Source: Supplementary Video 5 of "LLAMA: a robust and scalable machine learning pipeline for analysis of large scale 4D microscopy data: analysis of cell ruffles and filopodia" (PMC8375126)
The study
The authors built software that segments and tracks surface projections in 3D lattice light sheet recordings of living RAW264.7 macrophages, and used it to study ruffles (wave-like membrane sheets), filopodia (spikes) and "tent poles" (filopodia-like rods embedded in ruffles).

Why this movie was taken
It is one of ten ruffles drawn at random from those a computer filter found in an LPS-treated sample; the filter required a large ruffle touching two filopodia/tent poles at some time point. Cells express Lifeact, which labels actin. Left: the microscope image (grey). Right: the same view as segmentation, apparently a probability map with blended colours: cell body green, ruffle blue, filopodia/tent poles red, background black. Direct capture from the authors' viewer. Frames are about 5.3 s apart; the printed clock runs from 0 to 152 s. No scale bar.

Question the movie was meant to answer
Where does the ruffle come from, when and where do tent poles appear relative to it, and how do both change over time?

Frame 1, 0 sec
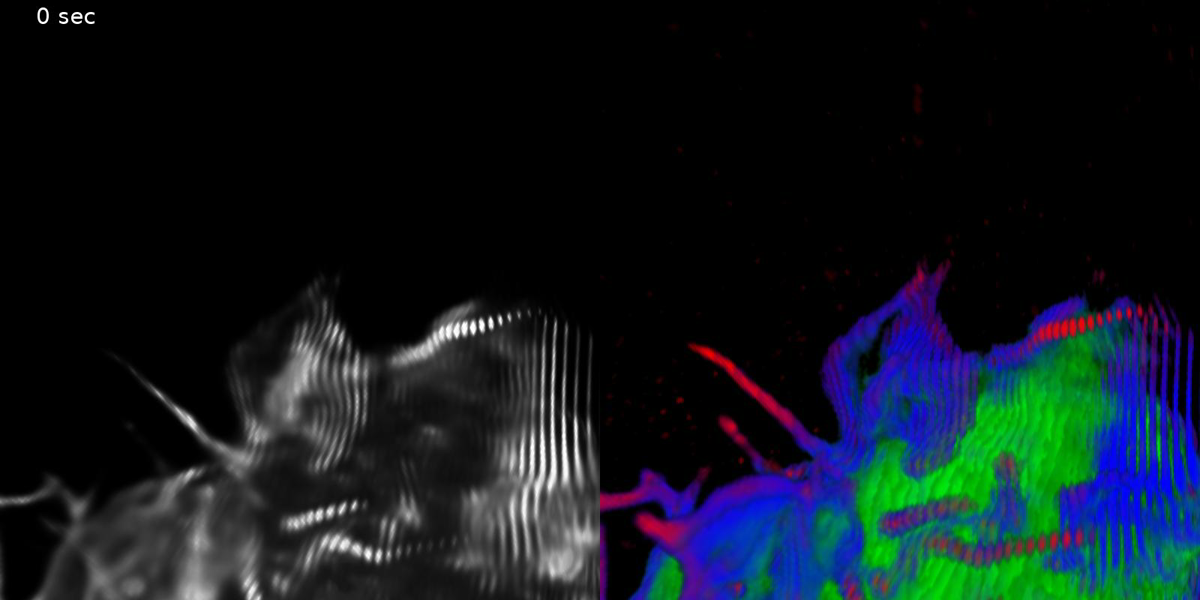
This is the actin-rich margin of a living macrophage activated by LPS, which signals through TLR4. From other work, ruffles are thin membrane sheets pushed out by Rac-driven, Arp2/3-branched actin, while filopodia contain parallel actin bundles. Tent poles are similar bundles embedded in a ruffle; in LPS-activated macrophages they raise the sheet and can twist together as it closes into a macropinosome, which gulps surrounding fluid. The movie asks whether poles precede the sheet or arise within it, and how both then change.

At time zero a ruffle already stands out from the margin, so its birth may precede the recording. Lifeact shows a thin, folded sheet rising to a peak, where the classifier's mixed ruffle and filopodium/tent-pole score suggests that poles, probably short ones, already support the tip. A long, straight filopodium leaves the margin beside the ruffle's base, with a shorter, fainter one next to it, so bundled and sheet-like actin coexist within a small region. Elsewhere, actin-dense ridges along the cell edge and over the body also score as filopodia/tent poles; they could be bundles or folded ruffle rims. The regular striping is probably a volume-sampling effect, not actin ribs. A single frame cannot show which structures are growing.

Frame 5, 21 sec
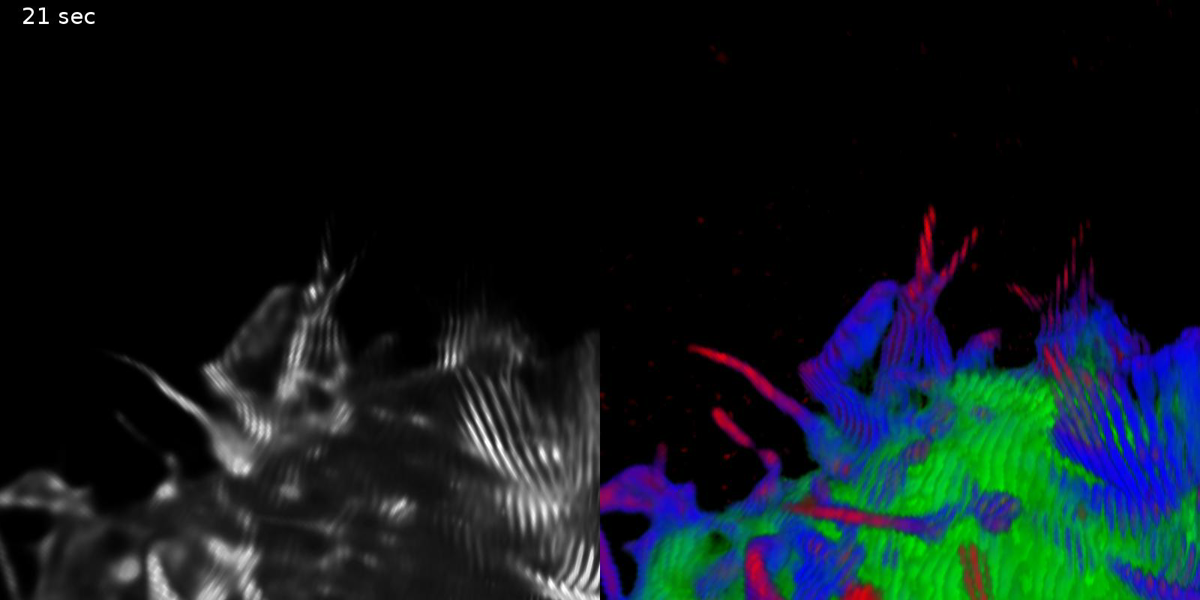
The ruffle's tip is now growing actin rods faster than its sheet advances. The short forked tip seen at the start has lengthened step by step into two diverging spikes, while the sheet's upper edge stays at about the same height. These poles therefore extend from an existing ruffle, although their first appearance may predate the movie. Formin- or VASP-driven elongation of bundled filaments is a likely cause, but Lifeact cannot identify the nucleator.

Below the spikes, the sheet loses ground: its broad lobe draped over the cell opens from 10 s and is mostly gone by 21 s. What remains is a rounded flap and an actin-rich column, with small gaps and loops at their base. This suggests folding, thinning or retraction, not yet a closed macropinosome. The neighbouring filopodium keeps its tip in place but bends, and its base broadens into the ruffle's web.

Farther along the margin, the dense ridge gives way between 5 and 10 s to a sheet topped by spikes. That rapid change favours a folded ruffle rim over a stable bundle there.

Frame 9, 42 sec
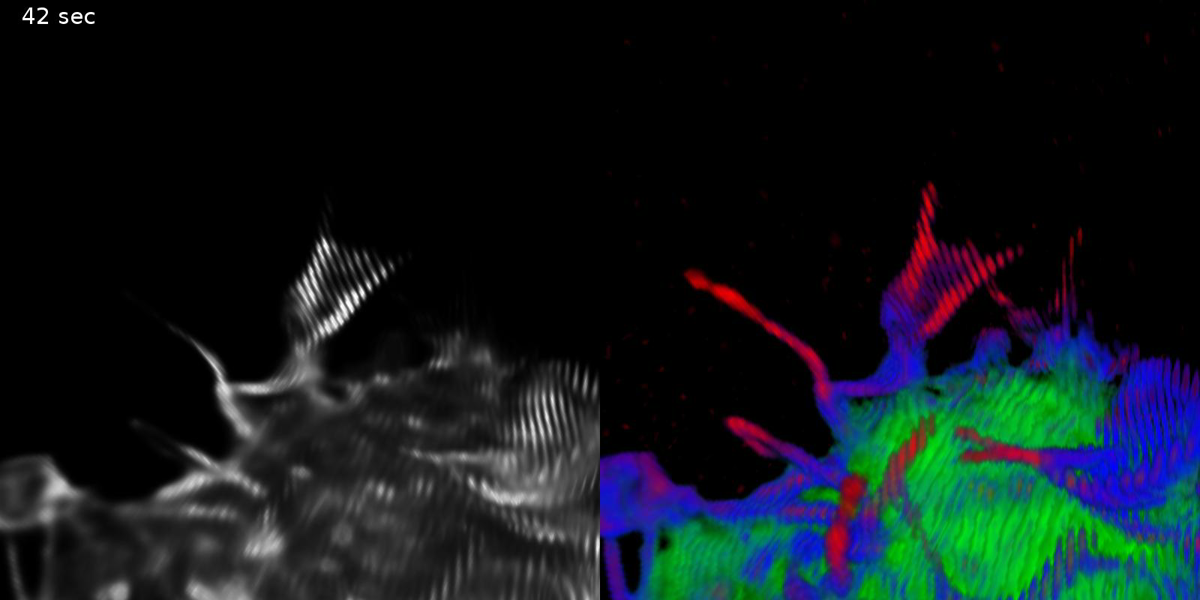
The ruffle is being rebuilt around its two tent poles: an actin-rich web now fills the gap between them, while the older flap beside them is lost. The poles diverge as separate spikes until about 26 s, when the upright pole stops gaining height; the other reaches farther outward until 36 s. A narrow bridge joins them by 31 s, leaving a small opening that closes by 42 s into a Lifeact-rich triangular sheet whose edges score as poles. Here the poles precede this new web, though both grew from an older ruffle. Branched actin probably spreads between the bundles, using them as a scaffold; a sheet turning face-on could add to the apparent filling.

Between 26 and 36 s the flap narrows to a strand, then sags into a low bridge linking the ruffle's stalk to the filopodium's base. It may have retracted, or folded edge-on. The filopodium kinks at that junction and its shaft swings outward, suggesting a pull through the shared web.

From a neighbouring ruffle, a forked actin-rich projection advances over the cell body from 31 s, probably a folding sheet with embedded poles.

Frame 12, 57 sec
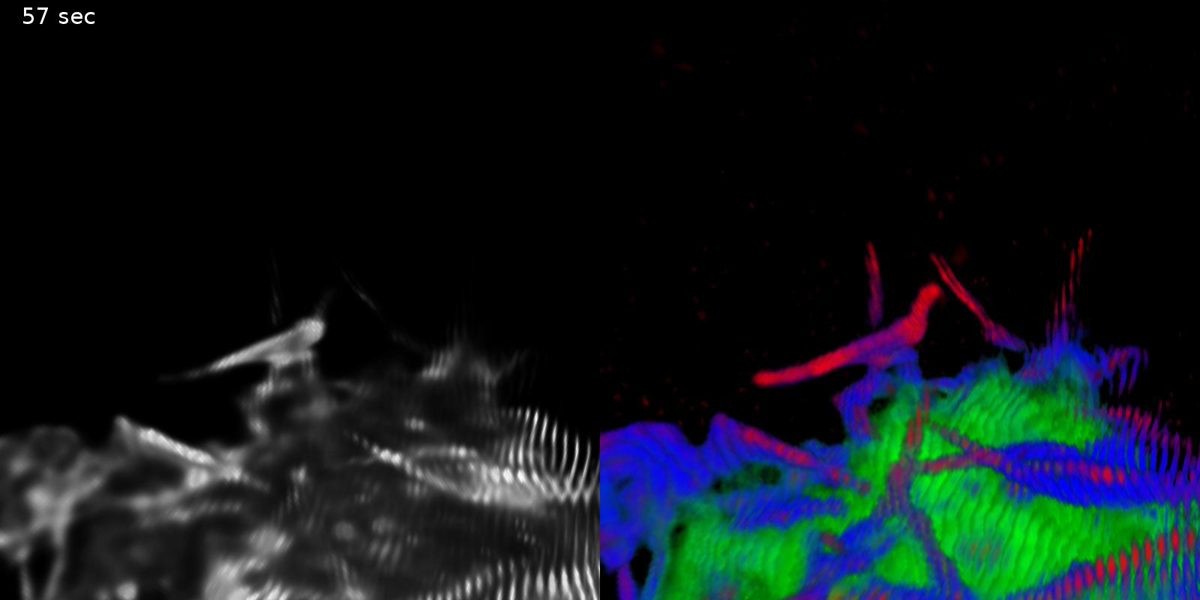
The ruffle is twisting about its stalk. Its web narrows by 47 s. By 52 s a pole-like corner points toward the filopodium's side, where the second pole had pointed away, and by 57 s the sheet is a dense Lifeact bar with two pole-scored arms splayed to opposite sides of an intact stalk. A pole swinging around the stalk would explain this better than loss and regrowth within 5 s, though identity is uncertain across that step. The arms stay long, so the bar is more likely the web folded or seen edge-on between turning poles than a collapsed ruffle.

The long filopodium swings toward the ruffle, probably becoming the faint spike beside it, so their shared base may be turning together.

Farther along the margin, the shorter filopodium acquires a web that joins the neighbouring rounded ruffle by 57 s. Here a free bundle precedes the sheet and seems to become its tent pole.

Over the body, the forked projection opens into an oval, two-rimmed fold, then narrows: possibly a macropinocytic cup, but closure is not shown.

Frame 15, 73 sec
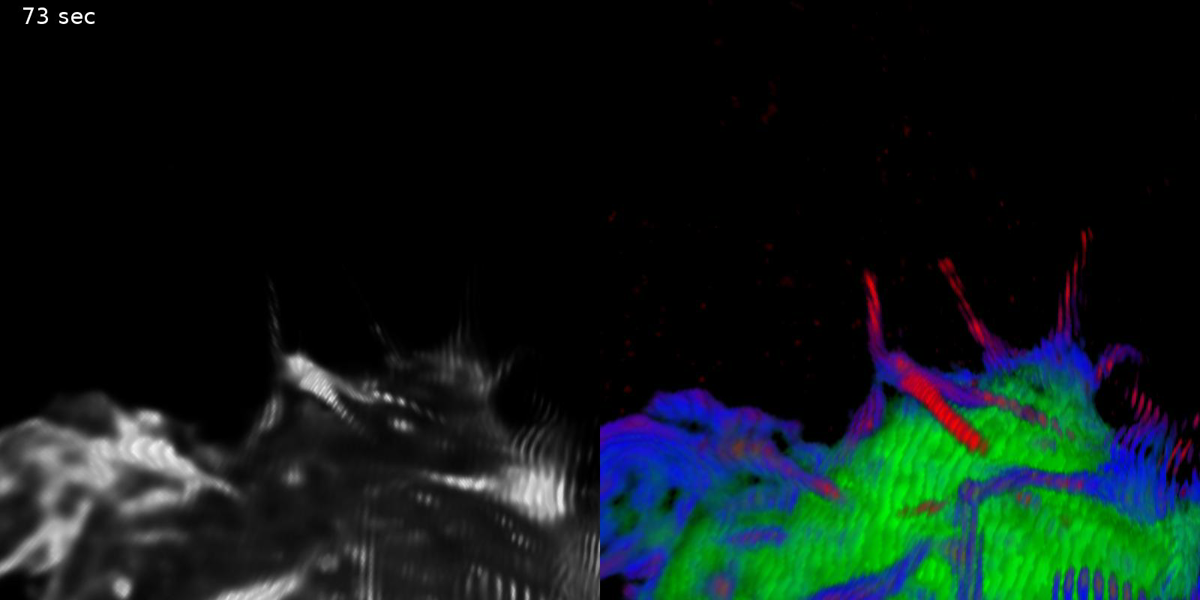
The two poles swing about the ruffle's stalk and close together, carrying the web with them. From 57 to 68 s the longer pole sweeps upright and then over toward the cell, turning roughly 90 degrees in each 5 s step; it slows to about 40 degrees by 73 s, when it lies beside the shorter pole over the body. Their wide angle shrinks to a V of roughly 25 degrees, with the web gathered between them. The upright spikes nearby barely change direction, so the turn probably arises at the ruffle's own base. At about 18 degrees per second in projection, it is tens of times faster than filopodial rotation measured in other cell types (about 0.4 degrees per second; PMC8960877), so myosin-driven spinning of the bundles alone is an unlikely cause. A bending base or released web tension is a guess. Converging poles resemble the tent-pole twisting that precedes macropinosome closure in other RAW 264.7 recordings, but no vesicle is visible here.

Over the body, the oval fold loses its opening by 63 s and shortens into an actin-dense ridge, consistent with rim apposition or collapse. The neighbouring ruffle crumples into a denser, looped fold around its embedded pole.

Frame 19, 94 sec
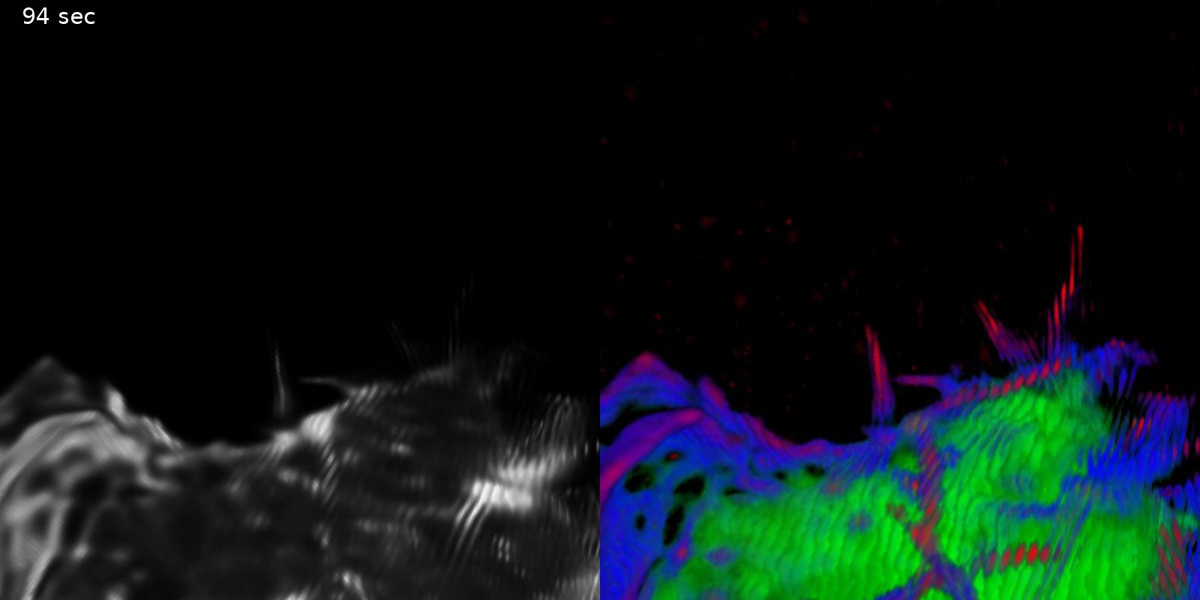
The ruffle's poles keep turning and then lie down, and the web holding them up subsides. The narrow V seen at 73 s reopens by 78 s as the thicker pole swings to the opposite side of the stalk, so the convergence did not last. A long pole points outward along the margin at 84 s. It may be the same one, but that would need some 230 degrees of onward turn, or 130 back, in a single step, more than in any earlier one, so its identity is open.

At 89 s the outward pole appears shorter and meets the neighbouring filopodium's tip in an arch, while a thin strand links its shaft to the upright spike. By 94 s the arch is gone, the strand is a free spike on the margin, a pole-scored ridge lies along the lowered edge, and the stalk's peak has sunk. Folding down or retraction would fit. The other pole stays over the body, merging with ridges there.

Farther along, the neighbouring ruffle spreads into curved, Lifeact-rich folds around dark hollows, possibly open cups, and raises a new peak; its embedded pole fades.

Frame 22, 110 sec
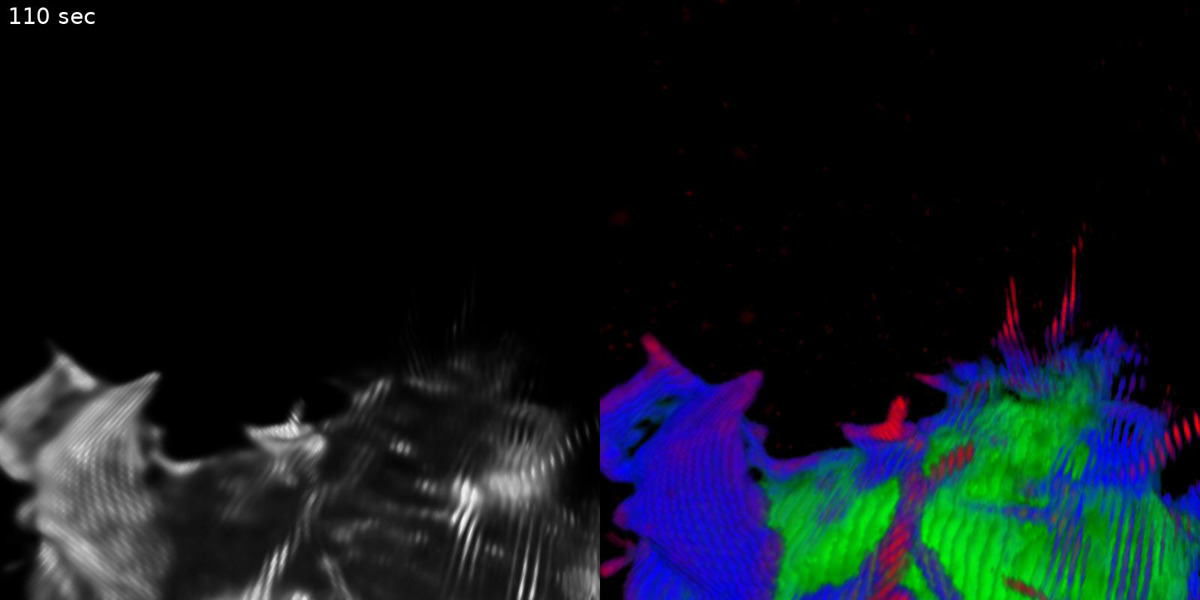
The old ruffle's pole appears to keep turning after the web subsides. The pole-scored ridge at 94 s gives way by 99 s to a long, gently bent Lifeact-rich rod reaching from the ruffle's base across the body, so the pole probably swung down over the cell rather than retracting. By 105 s it can no longer be told apart from ridges there.

Beside it, the upright filopodium gains a small looped web at its base by 105 s, then shortens to a stub by 110 s. Actin brightens at that base, where a new pointed shelf forms, so the bundle may be drawn into a small ruffle, though tilting would also shorten it. On the other side of the old stalk, the thin spike left at 94 s also gains a small web at its base, which widens as the spike's free part shortens.

The neighbouring ruffle now dominates. Its curved fold broadens at each step into a wide sheet with a pole-scored corner jutting beyond the margin, by spreading, unfolding or turning face-on. A pole-scored spike sharpens on the peak behind. The sheet hides most of the former hollows, so their disappearance does not show cup closure.

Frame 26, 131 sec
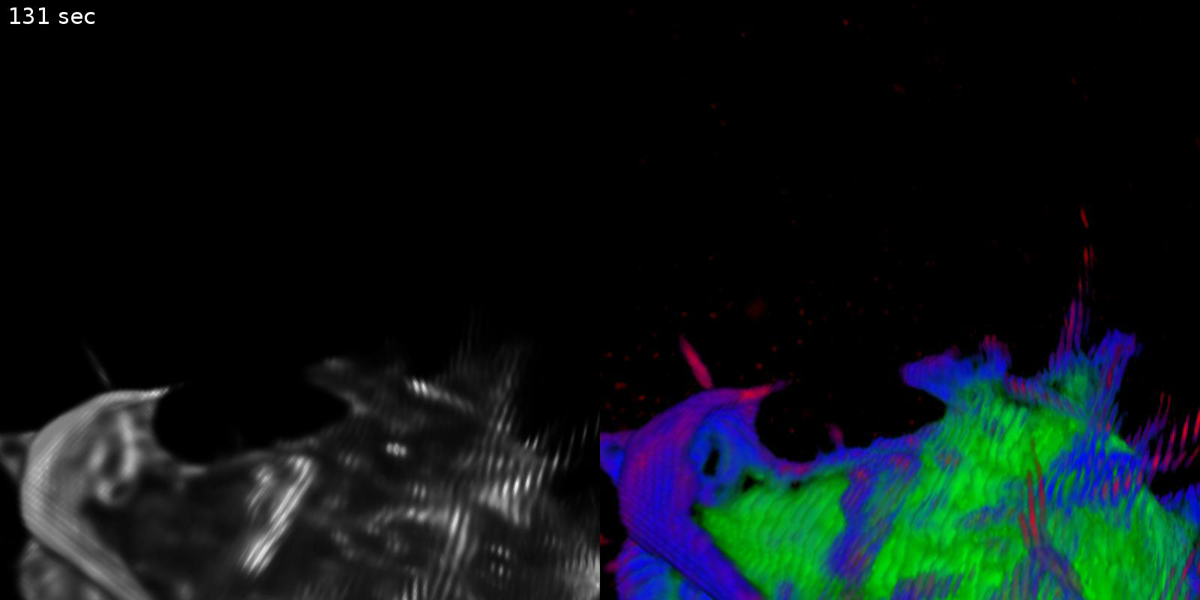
The former upright filopodium probably folds over the cell as a tent pole. Its stub gives way by 115 s to a Lifeact-rich triangular web edged by a long rod pointing inward, so tilting explains the shortening at 110 s better than disassembly. The rod barely moves until 120 s, then swings along the margin by 126 s, when a thicker bar crosses beneath it; by 131 s two parallel bars point inward, scoring mainly as ruffle, perhaps the web's folded edges. Here too the free bundle seems to precede its web, then turn with it.

Beyond the old stalk, the other thin spike's web more than doubles in area and reaches the nearly stationary tip by 131 s, making the spike the corner of a new sheet. A second support rises beside it.

The neighbouring ruffle curls into a crescent. Its broad face narrows as the pole-scored corner bends over, exposing a thin looped sheet around a hollow by 131 s. This resembles an open macropinocytic cup, but no closure is visible. The spike on the peak behind swings away, while another emerges at the crescent's edge by 120 s and lengthens, either growing from the existing sheet or rising from behind it.

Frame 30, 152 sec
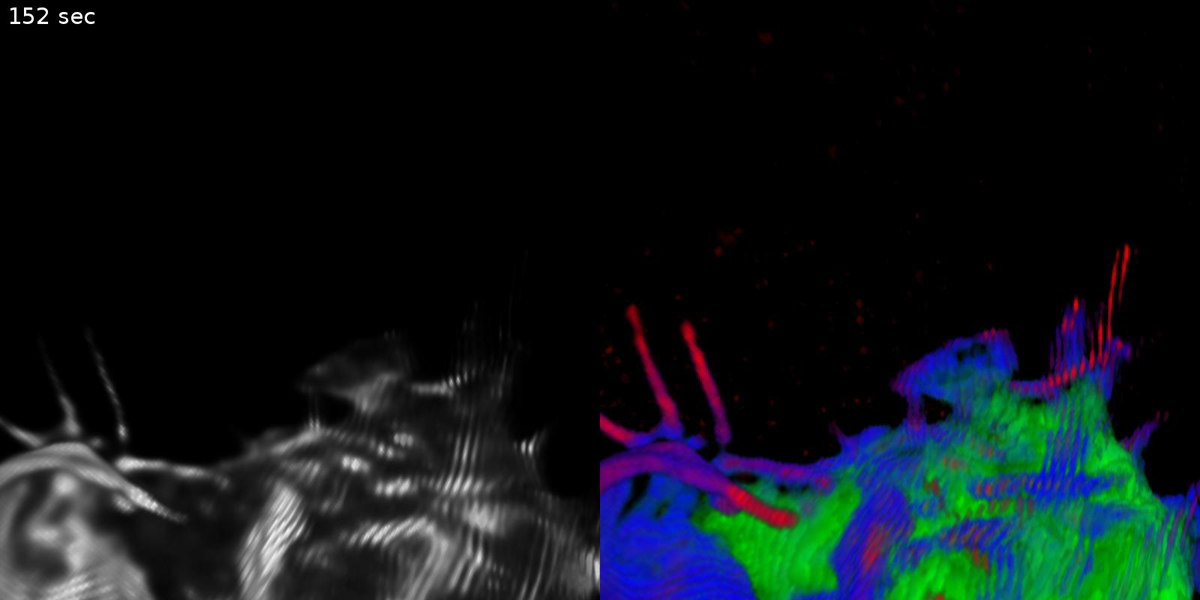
The neighbouring ruffle folds inward with its tent pole, the clearest sheet-and-pole turn since the first ruffle lay down. Its pole-scored corner sharpens into a rod angled outward until 141 s, drops nearly level with the margin by 147 s, and points over the body by 152 s, drawing the curled rim with it. A rounded, folded sheet fills much of the hollow behind the rim. This resembles a cup's lip folding over, but gaps remain and no sealed macropinosome is visible.

The spike at the crescent's edge is mostly uncovered rather than growing: its tip advances slightly until 141 s, while the sinking rim exposes its shaft. This favours the earlier "rising from behind" reading. A second spike appears by 141 s with its tip almost at full height, so it probably swung into view before the rim uncovered its base; a small web joins that base by 152 s.

The inward bars merge into one that lengthens across the body, then broadens into a patch as its outer end withdraws from the margin after 141 s. Beyond the old stalk, the newest sheet widens between its two supports, although openings remain. Overall, poles both extend from existing sheets and seem to precede new webs; the first ruffle's origin remains unseen.

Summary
The LPS-activated macrophage continually remodels its margin by combining two actin structures: bundled rods and thin sheets. In other work, Arp2/3-branched actin pushes out ruffles, while parallel bundles form filopodia and tent poles. Here a ruffle already stood on the margin at 0 s. By 21 s its forked tip had lengthened into two diverging poles while part of its sheet was lost, and between about 26 and 42 s a Lifeact-rich web filled the gap between them as an older flap narrowed and sagged. From about 47 s the structure turned on its stalk. The poles drew into a narrow V by 73 s, reopened by 78 s, and the web subsided by 94 s.

Activity then shifted along the margin. A neighbouring ruffle spread by 110 s, curled into a crescent by 131 s, and folded over the body with its pole by 152 s. Several folds resembled macropinocytic cups, but none was seen to seal. Beyond the first ruffle's site, a web that began at the base of a thin spike by 99 s had become a new rounded sheet by 152 s.

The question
The movie answers this partly. It cannot show where the first ruffle came from, because the sheet and probably its short poles were already present at 0 s. It shows more clearly that the poles lengthened from that sheet by 21 s and preceded the web between them (26–42 s). Elsewhere, free bundles seemed to gain webs in three places: by 57 s, from 105 to 115 s, and from 99 to 131 s. Neither order is therefore universal. Afterwards, poles and sheet changed together: they turned (47–73 s), reopened (78 s) and lay down (94 s), and the neighbour folded similarly (141–152 s). Pole identity is uncertain across the fastest steps, above all 78–84 s.

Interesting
First, one pole swung roughly 90 degrees per 5 s between 57 and 68 s while nearby spikes barely changed direction. Filopodia in other cell types rotate at only about 0.4 degrees per second, slowed by depleting myosin V or X (PMC8960877), so bundle twist alone seems too slow. A bending base or released web tension may swing the poles. I am fairly confident of the turn, but not of its cause. Subsecond imaging, with depletion of myosin V or X and with laser cutting of the web, would test it.

Second, free bundles seemed to become tent poles as webs joined their bases. The clearest case is the thin spike: its tip stayed nearly still while the web spread out to it by 131 s. Filopodia may therefore be ready-made scaffolds for ruffles. Confidence is moderate, since overlapping or turning sheets could mimic joining. A membrane label with Arp2/3 and formin reporters would show the order of assembly, and acute Arp2/3 inhibition would show whether webs need branched actin.

Third, the V at 73 s reopened by 78 s, so pole convergence may not be enough to form a macropinosome. In other macrophages most macropinosomes formed by collisions of PI3K-rich ruffles, and blocking PI3K left ruffling intact but stopped sealing, even from fully spherical folds (PMC8355319). The reopening is fairly clear, but calling it a failed cup is a guess. Fluid-phase dextran with a PIP3 reporter, scored over many ruffles, would separate sealed from abortive attempts.

